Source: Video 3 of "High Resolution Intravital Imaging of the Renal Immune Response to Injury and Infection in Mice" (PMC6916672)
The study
The authors set up a way to film immune cells for hours in the superficial kidney cortex of living, anaesthetised mice. The exposed left kidney is held still under a coverslip window by gentle vacuum and imaged with an upright line-scanning confocal microscope (40x/1.0 objective, 0.5 zoom).

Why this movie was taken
It is part of the basic description of the preparation in an unchallenged kidney (no deliberate injury or infection) of a wild-type C57Bl/6J mouse. Fluorescent antibodies were given intravenously: red is anti-CD31 (Alexa Fluor 555), labelling blood vessels; green is anti-Ly6G (Alexa Fluor 488), labelling neutrophils. The paper notes that proximal tubules are autofluorescent. Single panel; recording began directly after surgery. The printed clock, apparently h:min:s, runs from 00:00:00 to 01:09:48; the caption gives 0.3 frames per second, which does not obviously match this clock, so the frame interval is uncertain. Scale bar 50 µm.

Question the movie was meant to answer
Where are neutrophils in the unchallenged kidney cortex, how do they behave, and does their number change during imaging?

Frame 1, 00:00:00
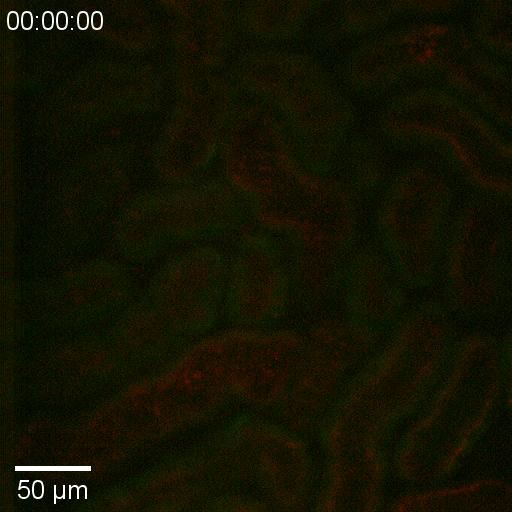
The superficial renal cortex is mostly packed, winding proximal tubules, which reclaim most of the filtered salt, water and protein. Peritubular capillaries run through the narrow spaces between them, carrying reabsorbed fluid back to the circulation. CD31 sits on the endothelium of these vessels, so anti-CD31 should outline them, while anti-Ly6G should mark neutrophils, which in a healthy organ are expected mainly inside vessels, passing with the blood or briefly holding to the wall. The movie asks whether that holds in an unchallenged kidney, and whether surgery and prolonged imaging themselves draw neutrophils in.

At this moment the tubules are what can be read. Their epithelium glows faintly in both channels, consistent with known proximal tubule autofluorescence, and some segments hold coarse grains in the CD31 channel, probably lysosomes or other autofluorescent inclusions. Thin lines along some tubule borders could be early endothelial label or tubular edges. The spaces between tubules, where capillaries should run, are mostly dark, so the vessel wall is not yet clearly labelled; the antibodies have probably not arrived or bound in quantity. No cell stands out as Ly6G-positive, but with so little label this cannot yet show that neutrophils are absent.

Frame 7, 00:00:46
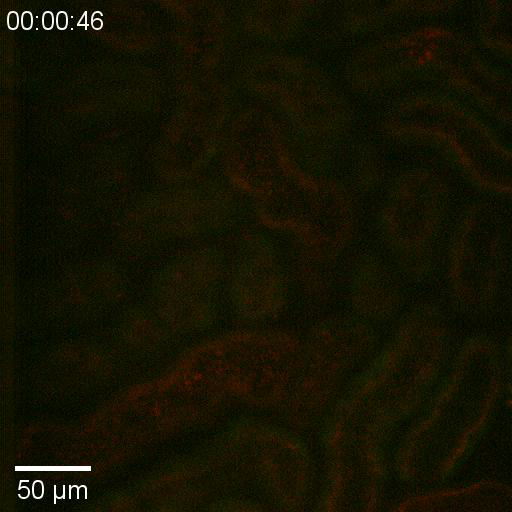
The kidney moves with the animal while its tissue organisation stays unchanged, and the antibodies have still not arrived. Around 00:00:23 the tubules nearest the top of the field show continuous rims around darker interiors, keep them at 00:00:30, then return by 00:00:38 to blurred, granular profiles, while the tubules below barely change. Endothelial labelling would not appear and vanish this fast, so breathing, or settling under the vacuum window, probably shifted part of the scan to another depth.

That shift makes the anatomy clearer: one plane probably grazes the outer part of a tubule, where its grains lie, and another cuts through its middle. The rims follow tubule borders, where CD31-bearing capillaries could press against the epithelium, but autofluorescence at the tubular edge could give the same outline.

Whether the tubules are blurred or sharply outlined, no branching vessels appear in the gaps between them, and CD31-channel signal there stays close to its starting level. Missing antibody therefore still explains the absent capillaries better than depth does. No distinct Ly6G-positive cell appears, so neutrophil numbers cannot be judged yet.

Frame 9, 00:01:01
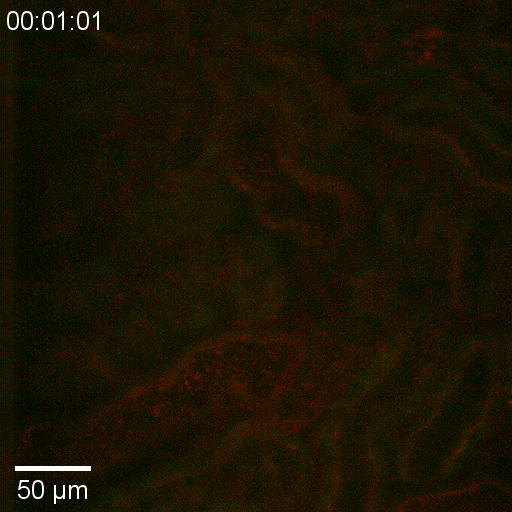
The anti-CD31 antibody begins to reach the peritubular capillaries, so the cortex's blood supply starts to emerge between the tubules. By 00:00:53 the dark gaps lighten across the whole field, and by 00:01:01 faint branching vessels can be followed in the upper cortex and around the broad tubule below. Signal along the vessel courses rises by about two thirds in 15 s, in the upper and lower cortex alike, while the tubular glow in the Ly6G channel hardly changes. A local depth shift would not do this, but label arriving with the blood would. Early signal this diffuse is probably antibody in plasma together with the first that has bound to endothelium.

The broad tubule across the lower field gains a curved border on its upper side and at one end, where capillaries now outline it. Its coarse grains stay in place, as expected for inclusions held within tubular cells rather than cells carried in blood. No distinct Ly6G-positive neutrophil is visible yet; with label only just arriving, this says nothing about how many are present.

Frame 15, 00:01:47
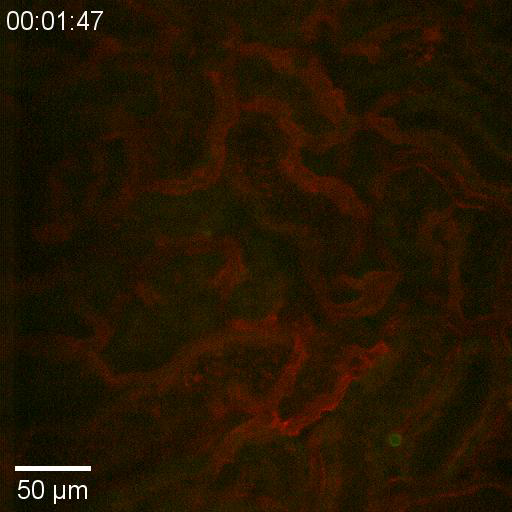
The anti-CD31 antibody keeps arriving and binding the endothelium, so the peritubular capillaries now stand out as branching vessels winding between dark tubules. Signal builds through 00:01:24, is interrupted in the upper cortex around 00:01:32 when tubular rims briefly return (another depth shift), then strengthens sharply by 00:01:40 and persists. Many capillaries are filled across their width, perhaps by free antibody in plasma plus wall seen at a slant; the brightest have crisper edges, fitting bound endothelium.

The first likely neutrophils also appear. Faint Ly6G-positive spots at 00:01:09 to 00:01:24, one beside a capillary loop at 00:01:17, are not held in place from frame to frame, as expected for cells carried in blood. A rounder cell, about 8 µm across, emerges faintly in the lower cortex at 00:01:24 and stays near one spot to 00:01:47, gaining a brighter rim as it takes up surface label. It was probably already there before the antibody revealed it. It may be briefly held in a capillary, but its vessel is unclear. Because labelling is just starting, these appearances do not show recruitment.

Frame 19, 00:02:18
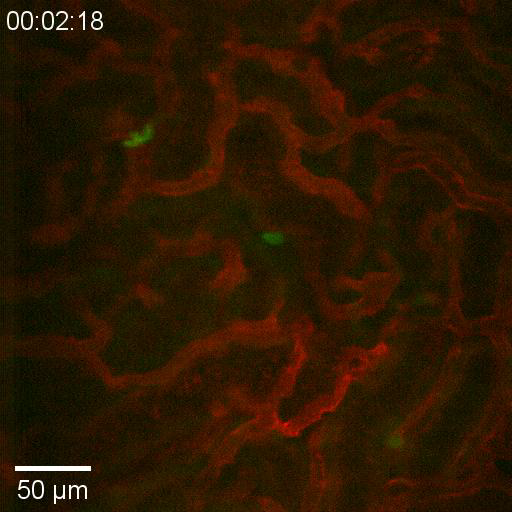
Neutrophils are now clearly labelled and behave in two ways, some passing through and others holding in place, as expected in a perfused, resting cortex. A Ly6G-positive cell appears in the central cortex by 00:01:55 and stays put to 00:02:18. It is stretched to about 14 by 8 µm, probably squeezed along or adhering within a capillary; CD31 is too faint there to confirm a vessel. The round cell in the lower cortex has now stayed for about 54 s, longer than "briefly"; its rim blurs from 00:02:10, probably because it is leaving focus.

Other neutrophils are seen once: one at the field edge at 00:01:55, one among the tubules at 00:02:10, then a ragged cell beside a capillary at 00:02:18. The last two could be one cell carried about 70 µm, but the gap prevents linking them; movement during line scanning could explain the ragged outline.

Anti-CD31 keeps accumulating on the endothelium, sharpening the capillaries. More visible neutrophils may therefore reflect labelling, not recruitment.

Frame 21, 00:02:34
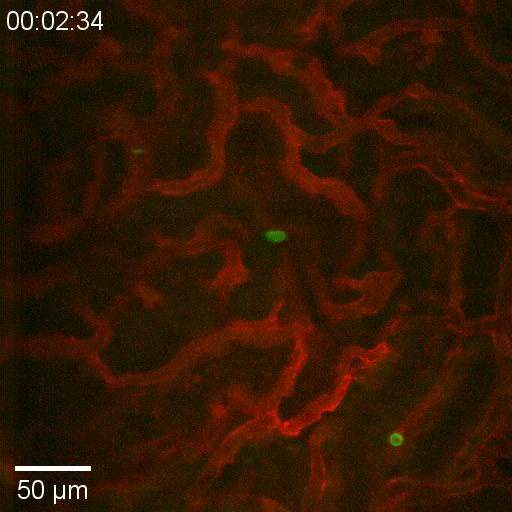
Two neutrophils stay lodged in the cortex while others pass through, so the resting kidney both retains and transports these cells. The round cell regains a sharp Ly6G rim at 00:02:26 and keeps it at 00:02:34, confirming that its earlier blur was a focus shift rather than departure; it has now stayed for about 70 s. The rim fits Ly6G on the cell surface, and the even outline suggests an unpolarised cell held in place rather than crawling. It sits at the end of a faintly labelled vessel, probably where a capillary turns out of the plane. The elongated central cell has stayed for about 39 s; its 2–3 µm displacement is no more than tissue motion could explain.

The ragged cell is gone by 00:02:26. At 00:02:34, a Ly6G streak about 8 µm wide but only 2 µm tall lies on a capillary nearby, probably another neutrophil carried past so quickly that only a few scan lines caught it. A dim cell near the field corner also appears once. These brief passages do not show recruitment.

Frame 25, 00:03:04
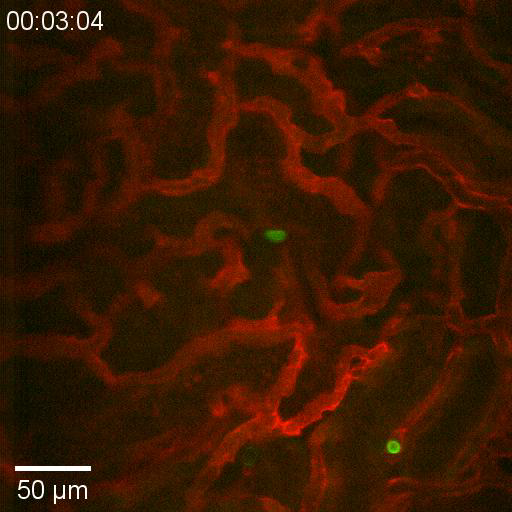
The round neutrophil has come loose and begun to creep along its vessel, so it was held only temporarily. It stays put until 00:02:49, then shifts about 2 µm by 00:02:57 and a further 3 µm by 00:03:04, while neighbouring capillaries barely move, so tissue drift is unlikely to explain it. Its path carries it away from the visible capillary segment, whose faint CD31 outline now reaches nearly to the cell, supporting an intravascular position. About 5 µm in 15 s is far slower than free flow. Because its rim stays round, with no visible leading edge, blood flow probably nudges a loosely adherent cell, though early crawling is possible.

The elongated neutrophil stays put, now for about 69 s. Two others, near the top and lower right edge, appear only at 00:02:41, fitting rapid passage. A dim round Ly6G-channel profile in the lower cortex gains a faint rim by 00:03:04; it was already visible at 00:02:34, so it is not a clear new arrival. Recruitment is still not evident.

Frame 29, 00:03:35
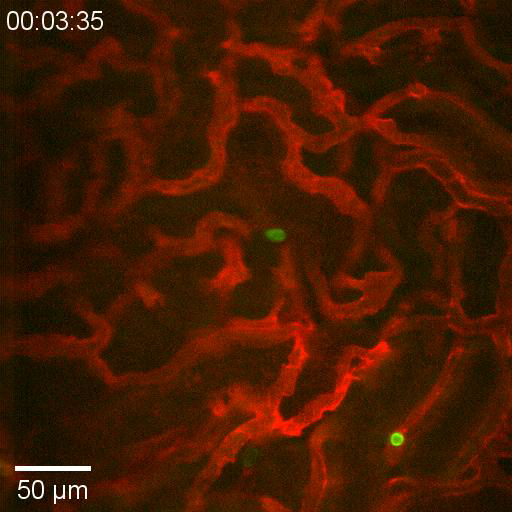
The round neutrophil in the lower cortex reverses course, which weakens my earlier idea that steady blood flow was nudging it. It pauses until 00:03:12, moves back toward the visible capillary segment by about 4 µm by 00:03:20 and 2 µm more by 00:03:27, then stops again, while neighbouring vessels barely shift. Faint CD31 label now appears on the side it has just left as well as ahead of it, strengthening the case that it is inside a capillary. Stop-and-go motion in both directions fits crawling along the endothelium, but the cell stays round with no visible leading edge, so fluctuating flow acting on a loosely held cell is also possible.

The elongated neutrophil remains lodged, now for about 100 s, and the label emerging on a nearby capillary loop ends just short of it. The dim round profile slowly gains Ly6G-channel signal, as a cell still taking up antibody would, but its rim is too faint to identify it. A faint smear in an upper capillary at 00:03:20 only is probably one more neutrophil passing. The capillaries brighten further, probably as anti-CD31 continues to bind. No additional neutrophil clearly settles, so recruitment is still not evident.

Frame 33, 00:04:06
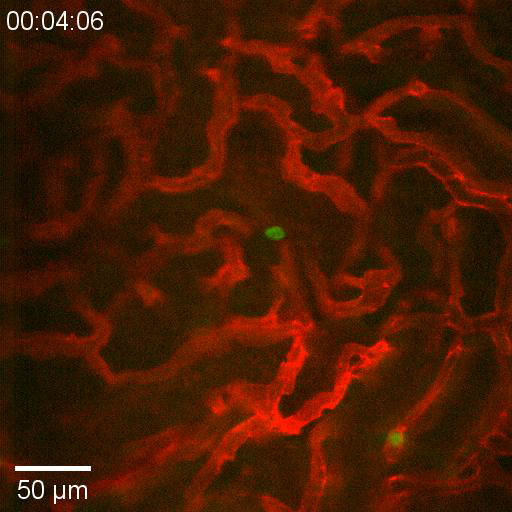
The neutrophil traffic still divides into held cells and brief passers-by, with clearer evidence now that passage is through capillaries. At 00:03:58 a Ly6G-positive cell about 20 µm long and 8 µm wide lies within a CD31-lined segment of the central cortex; it is absent in the frames before and after. It was probably squeezed along the vessel, although movement during the line scan could exaggerate its length. Another likely passer-by shows only at 00:03:51, on a capillary at the lower edge.

The round neutrophil has paused, holding its place to 00:04:06, so its earlier back-and-forth movement was not continuous patrol. Its rim blurs only in the last frame, just as the dim round profile disappears and the elongated cell's outline sharpens. A small depth shift explains all three better than detachment. CD31 signal now surrounds the round cell more closely, strengthening its intravascular position.

The elongated neutrophil has stayed about 130 s. No new cell settles, so recruitment is still not evident.

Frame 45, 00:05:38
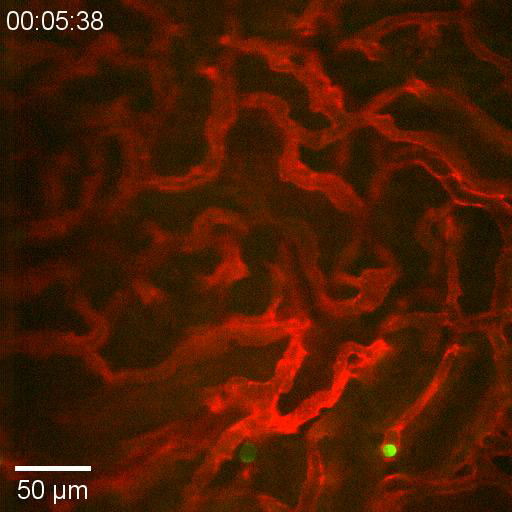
The kidney releases one of its two held neutrophils into flow, showing that long stays here can be temporary. The elongated cell creeps about 3-4 µm toward the nearby capillary loop by 00:05:08 and moves 6-7 µm more by 00:05:23, after about 3.5 min in place. At 00:05:31 its site is empty and a Ly6G-positive cell of the same size lies about 45 µm away over a neighbouring capillary, for that frame only. This is probably the same neutrophil being swept off, though another passing cell is possible. Faint CD31 label now bridges the area it occupied, so it sat in a capillary.

The round neutrophil's rim is sharp again by 00:04:21, confirming that its blur was a depth shift. It holds until 00:04:52, then moves about 9 µm away from the visible segment, mostly by 00:05:08, while neighbouring capillaries shift much less; crawling and flow-driven creep both remain possible. Its centre fills in as its signal reaches the display limit, so the rim can no longer be judged.

Another neutrophil lies inside a CD31-lined capillary only at 00:04:21, fitting passage. The dim round profile returns with focus, stays put and more than doubles in Ly6G-channel signal, which makes a neutrophil more likely. Recruitment is still not evident.

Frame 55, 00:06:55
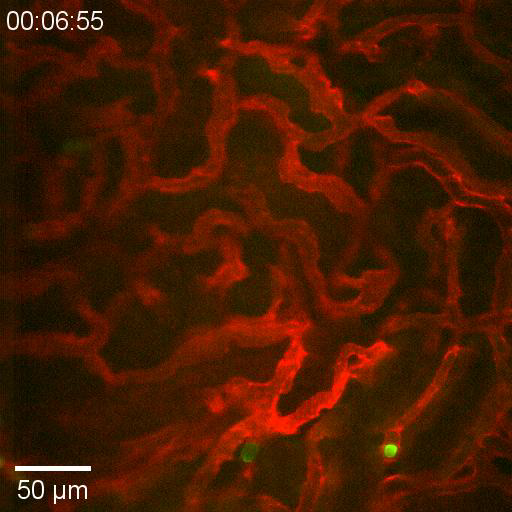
The round neutrophil has stopped creeping and keeps its new position from 00:05:38 to 00:06:55, shifting less than 1 µm, so it is moving in short steps separated by long pauses. It has now stayed in this part of the cortex for over five minutes. Faint CD31-lined walls reach to its position, which supports arrest inside a capillary, although the walls cannot be followed all the way around it.

A dim, elongated Ly6G-channel profile emerges among the upper left capillaries by about 00:06:09 and remains in place to 00:06:55. It is probably a neutrophil lodged along a vessel just outside the focal plane. Nearby capillaries and one tubule's autofluorescence change over the same period, so a depth shift may have revealed a resident cell rather than a new arrival. The dim round profile beside the lower vessels is also immobile and about 11 µm across; its Ly6G-channel signal keeps rising, so it is probably a second lodged neutrophil, slower to label or slightly out of focus.

Central capillary connections become more continuous, probably through both added anti-CD31 binding and focus drift. Recruitment is still not evident.

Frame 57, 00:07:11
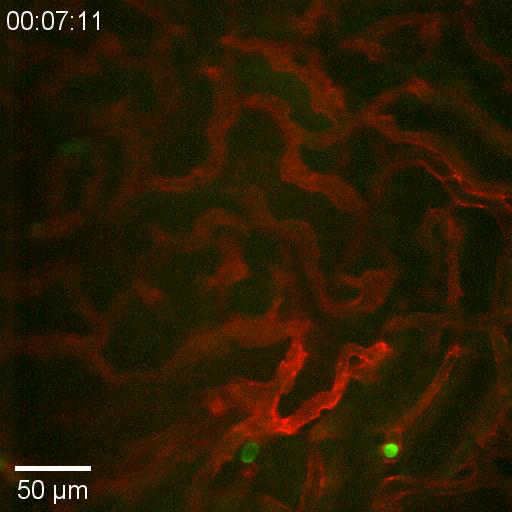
The neutrophils and vessels keep their arrangement, so there is no new sign of release or recruitment. The bright round cell stays within about 1 µm of its previous position beside the CD31-lined capillary segment, extending its arrest. The elongated Ly6G-positive profile among the upper left capillaries also stays put, as expected for a lodged cell rather than one in flow.

The CD31 signal falls across the whole cortex in two steps, at 00:07:03 and 00:07:11, while vessel courses and widths hardly change. Endothelium would not lose bound antibody this quickly and evenly, and Ly6G signal does not fall with it, so an adjusted channel setting is the likeliest cause; a small depth shift may add to it. With less glare, bound label stands out along the walls of the lower capillary loop.

The dim oval profile beside the lower vessels becomes clearer and regains a faint rim without moving. That makes a settled neutrophil slightly more likely, though an autofluorescent tubular structure is still possible.

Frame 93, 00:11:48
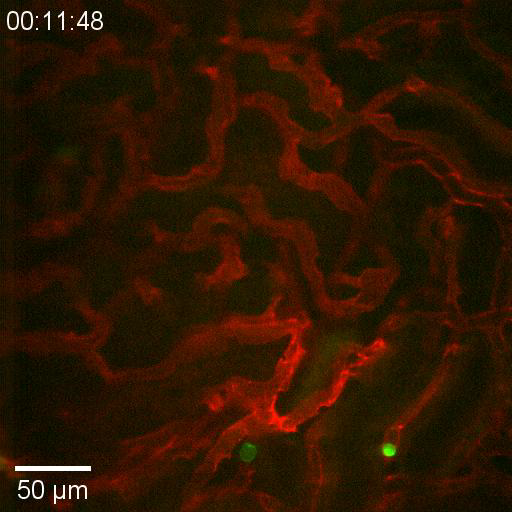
The round neutrophil remains arrested, its centre moving no more than about 2 µm from 00:07:11 to 00:11:48, so it has now paused here for over six minutes. CD31-lined walls converge on it from both sides, strengthening the case that it is held inside a capillary. Firm adhesion to the endothelium or trapping at a narrow bend could both hold a round cell this still. Its label is no longer even: one side is brighter than the rest, as if Ly6G had gathered there.

The dim oval profile beside the lower vessels proves mobile. Between about 00:08:20 and 00:10:15 it stretches and shifts about 6 µm toward the wide lower vessel, then returns and rounds up to about 11 µm by 00:11:48, while nearby capillaries stay put. An autofluorescent tubular structure would not do this, so it is very probably a second held neutrophil.

The Ly6G channel falls by about a third between 00:07:18 and 00:07:34, background included, just after CD31 did; a changed setting fits both drops. Diffuse signal in both channels then grows between the arms of the lower loop. This is probably an autofluorescent tubule entering focus; it has no cell outline. The upper left profile fades, fitting slow depth drift. No new settled neutrophil is evident.

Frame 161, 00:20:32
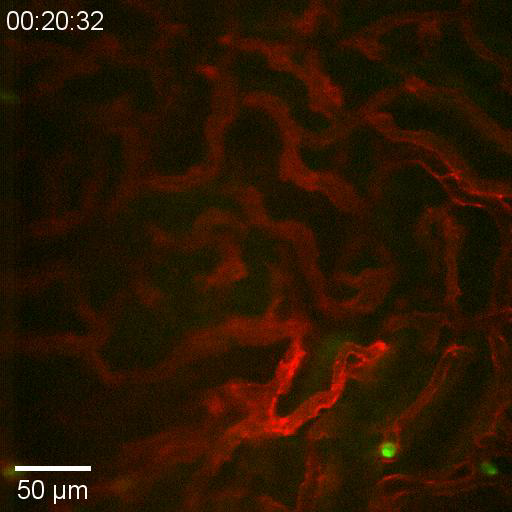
The neutrophil population turns over locally while one cell stays arrested. The round neutrophil is within about 1 µm of its position at 00:11:48, extending its pause to about 15 min, and CD31-labelled wall now curves around its far side too. That is the strongest evidence yet that it is held inside a capillary.

The oval cell beside the lower vessels now declares itself a neutrophil. After about 16 min nearly in place, from about 00:17:50 it pushes a narrow front into the wide CD31-lined vessel, brightens, and by 00:18:59 has drawn its whole body in as an elongated cell about 8 µm farther on. It is gone one frame later, at 00:19:07, as expected for a cell that crawled to the mouth of its branch and was then carried off by flow. By 00:18:59 another Ly6G-positive cell appears within one frame near the lower right edge and remains to 00:20:32, more like a new arrest than slow focus drift.

The upper left neutrophil travels along its vessel: it covers about 30 µm between 00:13:30 and 00:14:30, pauses near the next bend, then moves 15–20 µm beyond by 00:16:10 and vanishes. One cell's loss is matched by another's arrival, so there is no net accumulation.

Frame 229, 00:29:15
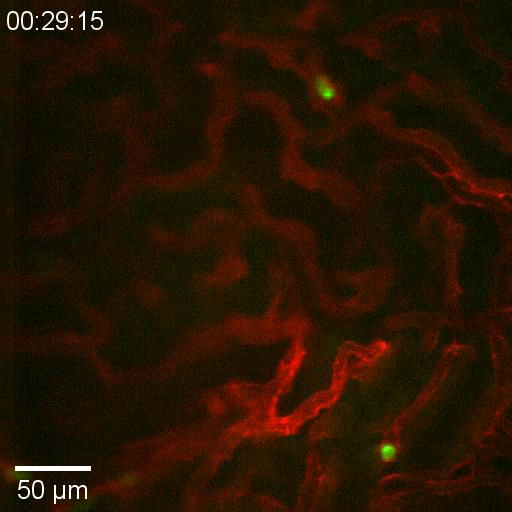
The cortex now gives its clearest example of a neutrophil crawling inside a capillary. From about 00:21:20, a cell stretched over about 20 µm lies where a thin CD31-lined branch meets a wider vessel, its narrow tail still in the branch. The tail is gone by 00:22:12, and the cell then advances steadily into the wider vessel, covering about 25 µm by 00:29:15 and speeding up from about 2 to 6 µm/min, while the vessels stay put. This slow, one-way movement by an elongated cell fits crawling on endothelium, which in muscle venules depends on binding of the integrin Mac-1 to endothelial ICAM-1 [PMC3603207], though flow may assist.

The round neutrophil shifts about 8 µm toward its visible capillary segment by 00:21:56 and is back by about 00:25, so "arrested" was too strong: it stays local but remains mobile. The lower right cell, held since 00:18:59, is gone by 00:24:53. Another lodges by the central capillaries at 00:22:12, slides about 7 µm and is gone after 00:24:00, a stay of nearly two minutes. One cell's appearance is offset by another's loss, so neutrophils still turn over without accumulating.

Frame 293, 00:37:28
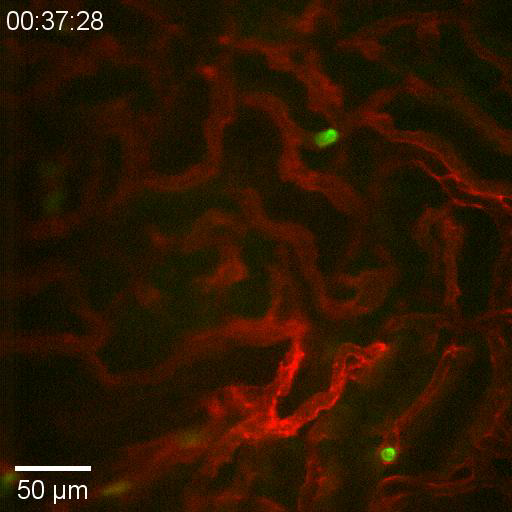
Neutrophils still move through the cortex at several speeds, and the earlier crawler shows how one mode gives way to another. It keeps crawling until 00:31:34, then leaps about 40 µm along the same CD31-lined vessel within one 8 s frame, in the direction it had been crawling. It re-engages about 10 µm farther on, slows and fades from view by about 00:33. It probably lost its grip, rode the flow briefly and caught the wall again.

In the wide vessel at lower left, a blurred Ly6G-positive cell advances about 22 µm from 00:34:46 to 00:37:28, toward the bright junction. That speed, near 8 µm/min, fits crawling, and a second cell follows it the same way. A cell holds in a central capillary loop from about 00:34:40 to 00:35:50, then is gone within a frame. An elongated one lodges at about 00:36:15 in a faint connecting branch. The round neutrophil stays within about 1 µm, its rim sharpening.

More Ly6G profiles are visible now, but several, including a nearly stationary pair at the left, are out of focus, so depth drift may contribute. This is not yet clear recruitment.

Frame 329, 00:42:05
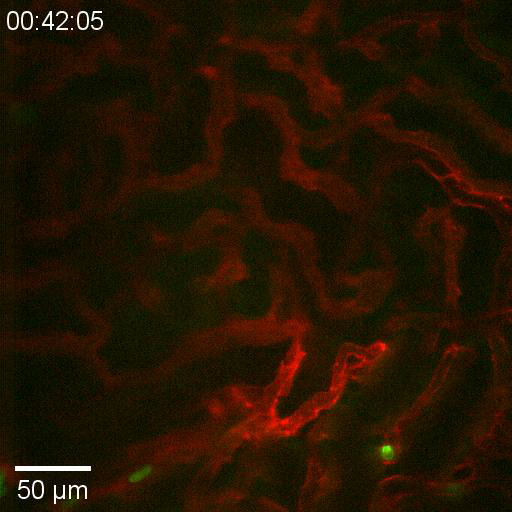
Held neutrophils go on leaving while others crawl, so the cells turn over without clear accumulation. The elongated neutrophil in the connecting branch stays through 00:39:00, shifting about 6 µm along it, and is gone by 00:39:47. The branch's CD31 outline is then easier to follow, showing that the cell lay along a capillary. It may have partly plugged the vessel, although a small depth change could also reveal the wall.

In the wide lower-left vessel, the leading neutrophil pauses near the junction and fades out by 00:38:20. Its follower, visible together with it until then, keeps advancing the same way, covering about 25 µm by 00:42:05 at roughly 5 µm/min. Both cells therefore take one route in one direction; their elongated bodies and slow pace favour crawling, though flow may assist.

The round neutrophil dims at 00:41:12 and 00:41:19 and is bright again at the same site by 00:41:27, so it probably left focus for about 15 s rather than being replaced. The left pair creeps along its vessel too, the front cell moving roughly 15 µm to reach a bend by about 00:41:40, and neither is clear at 00:42:05. Recruitment remains unsupported.

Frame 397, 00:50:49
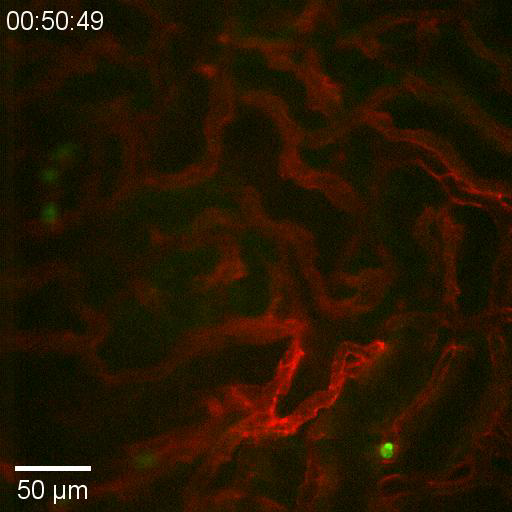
A neutrophil in the wide lower-left vessel crawls, then speeds away, while a new group lodges at the left. The cell advances about 25 µm toward the bright CD31-lined junction by 00:45:02, at roughly 6 then 11 µm/min, fitting crawling. Between 00:45:56 and 00:46:04 it covers about 24 µm in a single frame, again toward the junction, then holds there for nearly a minute and is gone by 00:47:05. It probably lost its grip, was carried by flow and re-attached. Another dim neutrophil occupies the vessel by 00:50:49.

The round neutrophil stays within about 2 µm but becomes pointed on one side at 00:45:02, then two-lobed, with a small bright lobe on a dimmer body. This suggests active deformation in a confining capillary, so "round and passively held" no longer suits it, although a second overlapping cell is possible.

Three blurred Ly6G profiles occupy the left by 00:49:24, one behind another along the capillary route taken by earlier cells there. The front one, present since about 00:46, creeps roughly 13 µm by the end. Vessel focus there changes little, so focus drift alone explains them less well; still, losses elsewhere leave the total near five, without clear recruitment.

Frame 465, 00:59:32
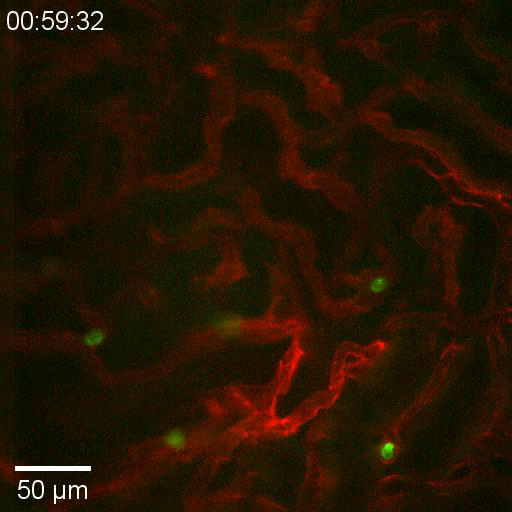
Neutrophils queue in one capillary and then leave together, so even a local build-up here is temporary. At the left, three and then four or five Ly6G-positive cells creep in file at roughly 1–4 µm/min along the same curved capillary route, the front one passing into the next branch. Between 00:57:52 and 00:58:23 all of them disappear, the leader first, while vessel focus hardly changes. A sudden release into flow fits best; perhaps the front cells had been slowing flow for those behind.

A neutrophil enters a CD31-lined loop right of centre within one frame at 00:53:46. It rounds up and then stays within about 3 µm to 00:59:32, fitting arrest inside a capillary.

In the wide lower-left vessel, a neutrophil advances about 35 µm by 00:55:11, slowing from roughly 10 to 4 µm/min, consistent with crawling. A follower is visible behind it at 00:55:18, and continues the same way after the leader fades. By the end, another neutrophil sits at a vessel fork below the emptied route, and a dim one enters the central vessel.

The long-held neutrophil stays two-lobed, ringed more clearly by CD31. About eight cells are in view before the queue clears and about five after it, so sustained recruitment is still unsupported.

